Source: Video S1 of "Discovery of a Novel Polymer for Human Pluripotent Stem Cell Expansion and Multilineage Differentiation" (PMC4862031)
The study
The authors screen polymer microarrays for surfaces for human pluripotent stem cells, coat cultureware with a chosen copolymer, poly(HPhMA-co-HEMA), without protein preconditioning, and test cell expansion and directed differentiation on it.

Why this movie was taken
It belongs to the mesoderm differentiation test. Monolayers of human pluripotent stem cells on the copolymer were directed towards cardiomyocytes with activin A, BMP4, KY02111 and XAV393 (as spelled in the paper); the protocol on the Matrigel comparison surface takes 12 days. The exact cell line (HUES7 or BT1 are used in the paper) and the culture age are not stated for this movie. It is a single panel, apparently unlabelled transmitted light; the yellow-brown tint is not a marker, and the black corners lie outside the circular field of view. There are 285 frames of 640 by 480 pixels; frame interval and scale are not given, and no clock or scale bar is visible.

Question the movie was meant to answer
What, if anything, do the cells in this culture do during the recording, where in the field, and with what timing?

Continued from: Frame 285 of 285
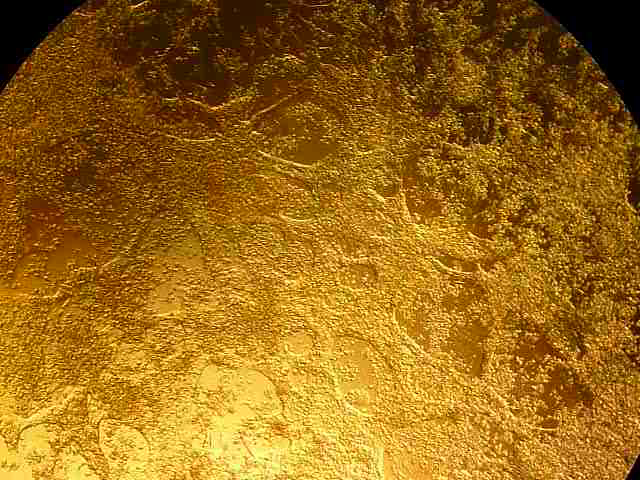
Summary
Human pluripotent stem cells directed toward mesoderm have formed a dense, joined sheet on the copolymer, and the sheet beats throughout the recording. Central cells between the ring-shaped gap and the largest pale gaps swing by about three pixels and return, with eleven central pulls seen at their peaks. The movie opens partway through a beat and ends during the recoil of another. The movements are small, so neighbouring frames look almost alike, but they repeat in place and in order.

Each beat follows the same sequence. Cells around the largest pale gaps shorten first and hold for seven or eight frames. The central sheet is drawn toward them, then the cords by the upper dark gap and the forked cord, then the coarse flank; cells at the edge furthest from the flank come last. The central cells recoil past rest before settling. Calcium-driven sarcomere shortening, spread through gap junctions and transmitted by cell junctions, is the likely cause, although calcium and voltage were not recorded. The gaps and cords move with the cells and return, so the layer stays attached.

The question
The cells contract rhythmically, as coupled cardiomyocytes would. Central pulls peak near frames 22, 48, 69, 96, 122, 146, 170, 197, 223, 247 and 274: on average every 25 frames, with intervals of 21 to 27. Most of the textured sheet takes part. Movement is strongest in the centre, in the cells beside the pale gaps and in a band of the coarse flank, and weakest in the outer flank next to the upper edge. The cords and flank peak about three to four frames after the centre, and the far edge about six to seven. Without a frame interval the rate is unknown; at ordinary video rate, a guess, it would be about one beat per second. Different directions and delays in different places rule out camera shake, and the swing does not decline. The movie does not show what fraction of cells are cardiomyocytes, or how the copolymer compares with Matrigel.

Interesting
First, the central cells are pulled one way and then past rest the other way. Late-shortening neighbours probably stretch them after the early ones relax. In other work, such cells on rigid surfaces show multiphasic contraction despite uniform action potentials, but simple twitches when detached or on soft gel (PMC9299844). I am confident of the two-way motion and moderately sure of the cause. Growing the same cells on a soft gel carrying the copolymer should remove the second phase.

Second, cells near the largest pale gaps lead every beat, so the pacemaker may lie there or just beyond the field. I am confident of the order of motion, less so of the source, because in other work contraction order in such sheets did not match the electrical wave (PMC7511828). Voltage or calcium imaging at a known frame rate would locate it.

Third, the coarse flank is drawn toward the centre and then swings outward on every beat. It is therefore mechanically joined to the beating sheet, but it could be contracting muscle, passive cells or dead cells carried on top. My confidence in any one is low. Troponin T and viability staining, with calcium imaging of the flank, would distinguish these.

